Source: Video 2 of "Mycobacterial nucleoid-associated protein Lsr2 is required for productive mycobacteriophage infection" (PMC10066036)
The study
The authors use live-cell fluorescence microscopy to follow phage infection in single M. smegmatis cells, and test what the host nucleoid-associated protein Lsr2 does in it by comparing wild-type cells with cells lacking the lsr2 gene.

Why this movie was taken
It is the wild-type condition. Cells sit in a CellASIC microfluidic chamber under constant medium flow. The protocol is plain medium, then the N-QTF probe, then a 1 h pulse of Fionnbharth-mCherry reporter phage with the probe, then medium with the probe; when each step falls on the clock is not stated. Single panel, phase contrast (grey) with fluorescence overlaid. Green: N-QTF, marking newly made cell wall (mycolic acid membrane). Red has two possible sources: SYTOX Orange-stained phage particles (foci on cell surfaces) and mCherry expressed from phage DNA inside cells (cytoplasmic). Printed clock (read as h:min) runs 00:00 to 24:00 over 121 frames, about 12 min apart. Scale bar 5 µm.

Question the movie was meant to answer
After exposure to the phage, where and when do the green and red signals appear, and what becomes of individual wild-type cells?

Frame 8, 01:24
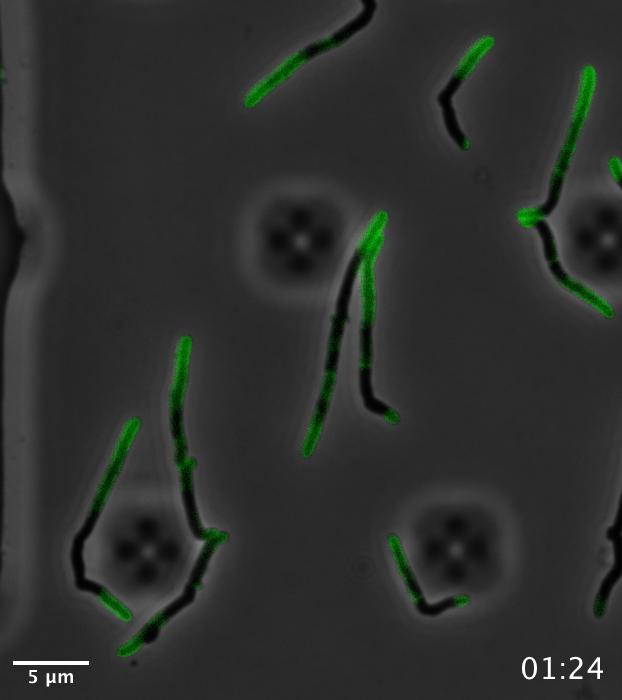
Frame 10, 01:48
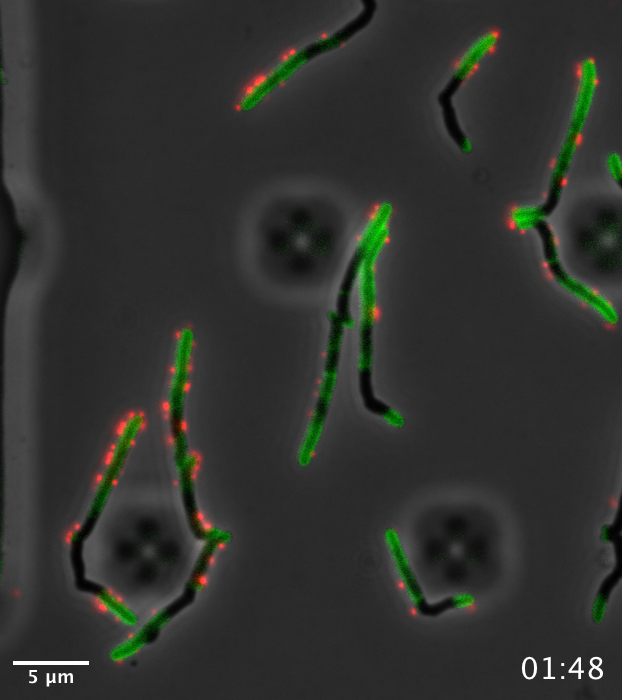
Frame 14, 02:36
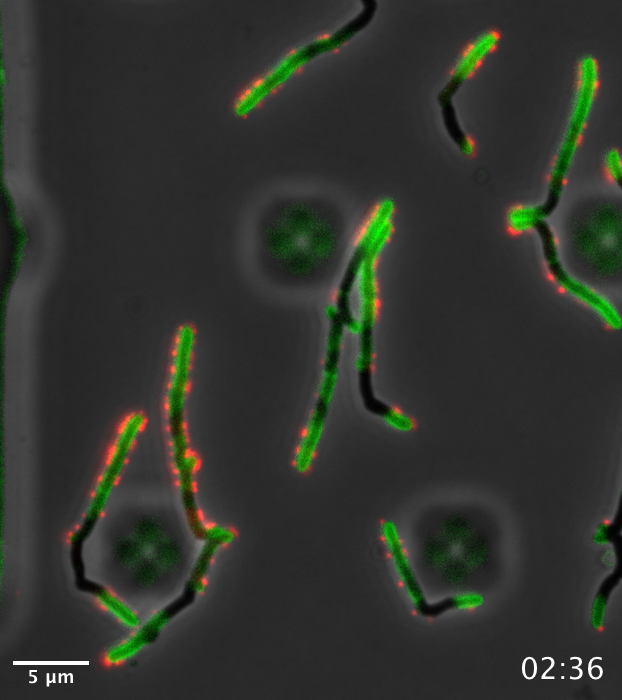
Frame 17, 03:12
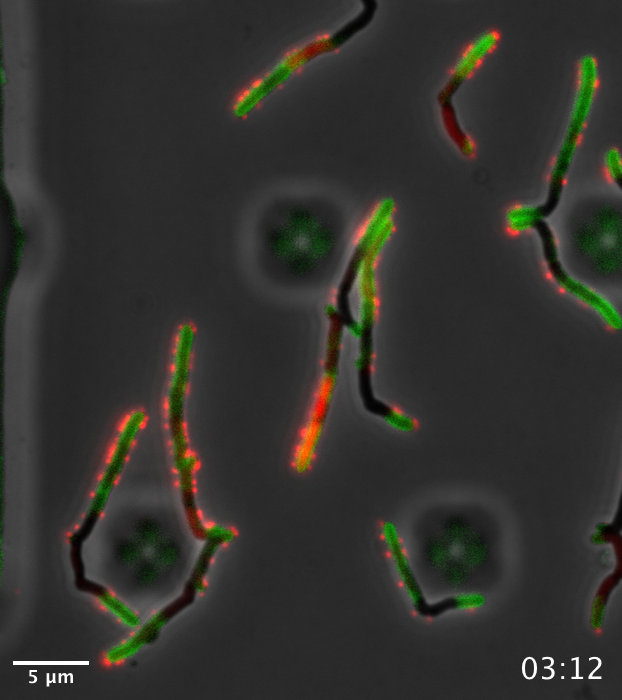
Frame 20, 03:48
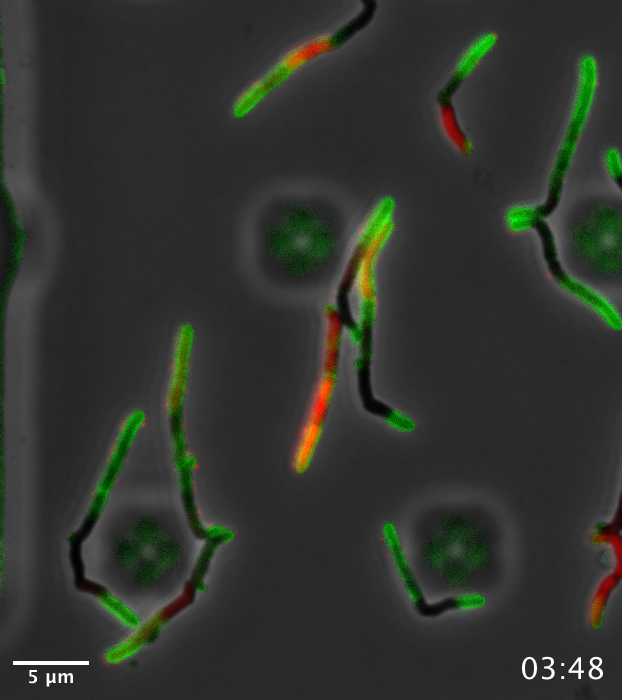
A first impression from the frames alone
Both surviving lineages come from interior compartments with old, N-QTF-dark wall. Seen: when phage arrive, the two compartments that later found lineages are mostly unlabelled and nearly particle-free, while the labelled, tip-bearing compartments around them express mCherry and/or lyse. In the second wave, outer cells with labelled tips turn positive while much of the dark core stays negative. Inference: if phage land mainly on young envelope, a closed interior compartment with little active wall synthesis is a transient refuge that depends on position and wall age, not on genetic resistance, since the descendants are infected later. Limits: n is two lineages, another dark compartment (upper cell) lysed by 08:48, and the left-hand survivor's labelled lower pole stays uninfected to the end.

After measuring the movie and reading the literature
Two phage survivors began as poorly labelled compartments
In one movie, the two bacterial compartments that outlived the first phage wave and founded new growth were the two with the least newly made wall beforehand, but seven of the nine poorly labelled compartments died anyway, so old wall alone is not shown to protect.

Mycobacteria grow at their tips and stay joined after septa form, so one visible rod can hold several closed compartments. The first reader proposed that both surviving lineages came from interior compartments with old wall.

The limits come first. Only two of 25 compartments founded lineages. Seven of the nine darkest died, so dark against bright is inconclusive (2 of 9 against 0 of 16, p=0.12). Survival with matched particle load, scoring by septum status, and rechallenge cannot be done here.

What holds is narrower: both founders were the two darkest of 25 just before phage arrived (p=0.0033). They carried few particles at frame 14, and load follows label overall (rho 0.65), but the low load weakens at frame 11 and when particles shared with neighbours are counted as theirs. They are also among the four shortest compartments, which fits the data about as well (p=0.02).

The stronger wording fails. The central founder had snapped free at one end by frame 10 and bore a green pole that kept extending through the first wave; a particle sat by its other end. The left founder was truly dark, but about three particles sat at its junction, and faint red inside it rose and vanished without mCherry. It stayed near 3.2 um in frames 36-48 and passed 8 um by frame 99. Failed infection with recovery is possible; dye leak is as well.

Darkness was not sufficient: an equally bare compartment became a ghost without mCherry, and others with two to four particles were infected. It is not a clock for wall age either, because the second-wave core and lsr2-mutant colonies are dark despite recent growth.

No other movie can test survivor origin. In wild type with BPs, three of three measurable old poles nearly stop while three of three measured interior-derived poles grow, but one labelled old pole keeps growing, and many interior-derived cells later lyse. The lsr2 mutant with BPs looks similar by eye. With Fionnbharth, labelled lsr2-mutant compartments often survive.

The paper reports avoidance of old wall and counts two uninfected wild-type cells, but in the passages and legends read does not ask where survivors arise. Low receptor expression as a route to transient survival is known in E. coli. My view: a low-exposure tail is the likeliest account (about 50%), inferred from two compartments, with chance and small size close behind.

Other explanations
(1) Chance plus small size, about 30%. For: 2 of 4 shortest compartments founded, 0 of 21 longer (p=0.02); about 3.3 foci expected on each by length. Against: the equally short C2 and D3 were infected, D3 late.

(2) Left survivor was hit, infection failed, growth paused and recovered; about 15% for that cell, and it can coexist with the others. For: faint red inside it, particles at its edge, flat length then regrowth. Against: red may be SYTOX leak or spread light, and interior red falls in many cells by frame 19; a pause may follow from having no mature pole.

(3) Shelter by touching neighbours. Possible, untested.

(4) Genetic resistance of whole lineages, under 5%: progeny turn red and one lyses. The left lineage's lower cell stays negative and was not rechallenged.

(5) Dark does not mean old. In the second wave and in lsr2-mutant colonies, cores of recently grown cells are dark with green tips, so darkness means no recent synthesis. This undercuts the second-wave half of the claim.

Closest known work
PMC10066036 (opened): same movie; preferential binding to new wall. Left over: where survivors come from.

PMC8509860 (opened, passages): nearest idea. Single E. coli surviving T4 in microfluidic refuges had lower prior receptor expression (42 survivors, 108 killed) and were not genetically resistant. Same: low receptor gives transient survival. Differs: expression level, not wall synthesis or compartment position; other organism and phage.

PMC13484751 (opened, abstract-length): D29 adsorbs at poles and septa, infection heterogeneous and asynchronous; nothing on survivors.

PMC10117723 (search result only): regrowth of transiently phage-resistant Streptomyces mycelium. PMC10465359 (search result only): BPs and Muddy need trehalose polyphleates.

What is left as new is a two-compartment observation in mycobacteria. Searches covered open papers only.

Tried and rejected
Tip tracking of the central survivor failed on contact with its neighbour after frame 14 (the jump in a check is not growth); replaced by phase panels. A first length measure of the left survivor included a neighbour's ghost; replaced by a stricter threshold. Strong particle-count difference: rejected as robust after varying frame, threshold and focus ownership. mCherry as the mark of infection: rejected, since heavily loaded C1 and H1 (14 and 6 foci) lysed with little or no mCherry, and F1 and D2 (7 and 11) stayed mCherry-negative and stopped or paled. Old-pole arrest as a mark of infection in S2: almost all old poles stop by about frames 14-17 whether or not mCherry appears. My earlier S5 wording missed the one old pole that kept growing; corrected.

